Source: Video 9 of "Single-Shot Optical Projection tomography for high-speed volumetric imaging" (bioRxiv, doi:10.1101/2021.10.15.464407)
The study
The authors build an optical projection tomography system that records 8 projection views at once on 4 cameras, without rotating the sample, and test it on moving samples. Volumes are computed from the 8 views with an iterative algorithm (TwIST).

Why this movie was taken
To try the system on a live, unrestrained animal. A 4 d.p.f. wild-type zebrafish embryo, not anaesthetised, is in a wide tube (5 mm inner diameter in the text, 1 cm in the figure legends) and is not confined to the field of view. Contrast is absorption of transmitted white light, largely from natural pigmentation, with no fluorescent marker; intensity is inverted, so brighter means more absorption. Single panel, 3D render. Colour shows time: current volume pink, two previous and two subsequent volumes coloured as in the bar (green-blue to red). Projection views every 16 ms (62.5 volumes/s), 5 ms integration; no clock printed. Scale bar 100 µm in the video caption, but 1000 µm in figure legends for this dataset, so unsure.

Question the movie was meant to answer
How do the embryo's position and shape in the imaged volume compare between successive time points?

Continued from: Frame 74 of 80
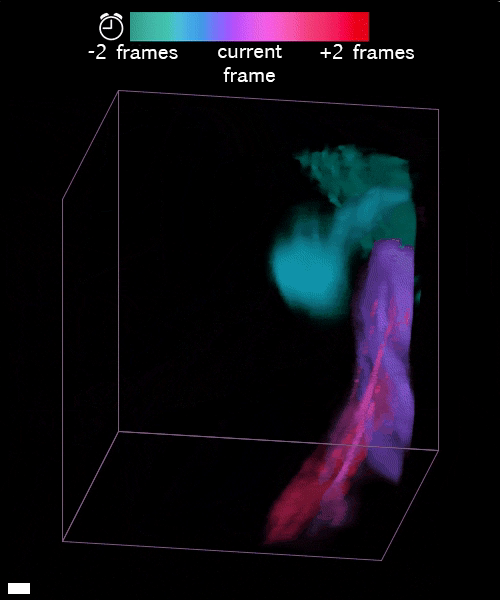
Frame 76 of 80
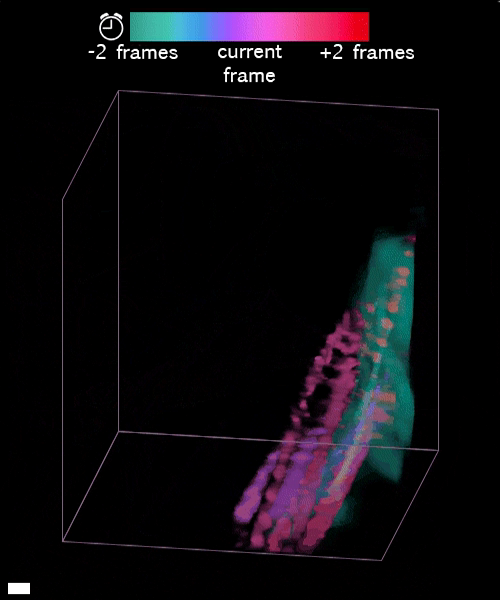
The fish carries its counter-swing a little farther, then brakes, and its trunk begins a small return stroke or slides along its axis. The lower trunk's sideways steps shrink after the first jump: it moves outward once more as a short, oblique pair of pigment rows. In the latest upcoming position it lies slightly back toward its former side, by perhaps a quarter to a third of its width, and much more of it runs up through the volume. Left-right muscle alternation would explain a return, as would elastic recoil and water drag, while a glide could bring more trunk into view.

The smooth, blurred trunk has resolved into distinct melanophores in two well-separated rows, as expected when the body slows. The thin dense line does not persist, so a roll that opens the stripes toward the viewer is plausible, but unproven.

Calling this the start of a new fast turn now looks too strong: the visible trunk has tilted only about 20–30° in projection. Only striped trunk remains, as expected if the head and yolk region have led out past the floor, but with the ends clipped the exact heading cannot be measured.

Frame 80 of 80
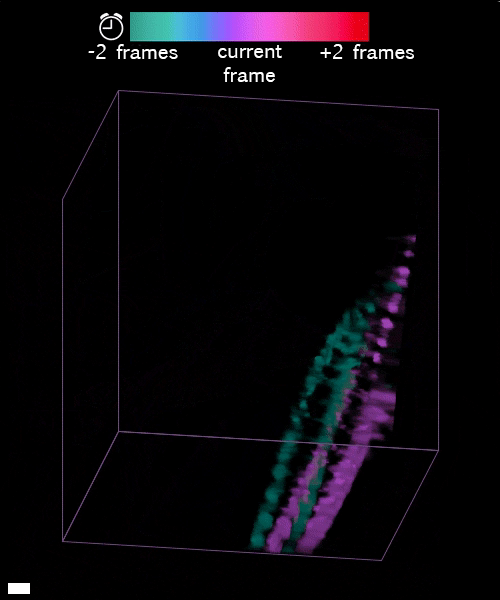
The fish completes the return stroke, and its trunk swings back across its own axis with the motion still unresolved when the movie ends. No volume later than the last position already previewed enters this interval. As older positions drop out, the order becomes clear: the short, oblique trunk is followed by a longer, curved one, then by one farther back toward its former side.

This last step, within about 16–32 ms, covers roughly half the spacing of the melanophore rows at the lower end and nearly all of it higher up, tilting the trunk slightly. A glide along the axis cannot explain such sideways movement, so my quarter-to-a-third estimate captured only the first step. Opposite-side muscle contraction probably drives it, with recoil possible.

The melanophores stay distinct in two rows, which fits moderate speed and no further large roll. With both ends clipped and no later volume, another bend and a coast remain equally possible.

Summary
The system is a freely moving 4-day-old zebrafish whose trunk muscles bend the body against water. In zebrafish, hindbrain and spinal circuits are known to time these left-right contractions. Volumes are consecutive at 16 ms, so the movie covers about 1.3 s; times below count from the first volume shown.

The fish first pivots slowly with a nearly straight trunk (to about 0.18 s). It then turns so abruptly that one volume shows almost no fish, makes smaller reversing swings and nearly halts by about 0.30 s. A second fast turn starts near 0.38 s, followed by a partial counter-swing, a small return stroke and about 100 ms of rest. A third series (about 0.70–0.85 s) includes a short advance and a deep C-shaped bend, then leads through a last small return stroke into a glide lasting to about 1.10 s. Further bends follow near 1.12 and 1.18 s, and the movie ends mid-stroke.

Large posture changes usually take one to three volumes, which suggests strong one-sided contraction. Counter-swings probably reflect opposite-side contraction, helped by recoil; water drag probably ends them.

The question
Position and shape differ little between successive volumes while the fish rests or glides, but greatly during fast bends. In frame 1, positions overlap along most of the body and separate mainly at the tail; in frame 62, the trunk creeps along its axis by only about 3 µm per volume (if the bar is 100 µm) with its shape preserved. In frame 22, the upcoming body lies across the old axis, and in frame 41 the rear trunk jumps about its own width while the bulky end stays. In frame 46 the body axis turns by roughly 130° in two volumes. Frame 80 shows a sideways trunk shift of roughly half to one stripe spacing.

The movie answers the question partly. The comparison is clear for visible tissue, but clipped ends, blur, overlay and missed peak bends (one volume in frame 11 is nearly empty) prevent complete measurements of posture or heading.

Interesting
1. The fish alternates bursts of bending with quiet spells of only about 100–200 ms (frames 31–41 and 52–66). This could mean repeated startle or agitated swimming, perhaps driven by light or confinement; older larvae in light are known to make short, frequent bouts (PMC13678715). The pauses are fairly certain, the cause is not. Longer recordings in infrared light and wider chambers, with controlled stimuli, would test it.

2. The two melanophore rows change their apparent spacing after turns and stay separated during the glide (frames 52–62). The fish may roll as it turns, perhaps before vestibular reflexes, which are known to right roll-tilted larvae with a slight body bend (PMC10006170), correct it. Confidence is moderate to low, because yaw and viewing angle also matter. Tracking both eyes and the swim bladder in 3D, with and without otoliths, would test it.

3. The rear trunk swings visibly before the bulky end at one turn (frames 41–43). This could be a small preparatory stroke or tail-led steering, rather than the near-synchronous bend of a Mauthner C-start; small tail bends before a C-start are also seen in some escaping larvae, although in the counter direction (PMC12180146). Confidence is low at 16 ms sampling. Kilohertz whole-body imaging with Mauthner ablation would test it.

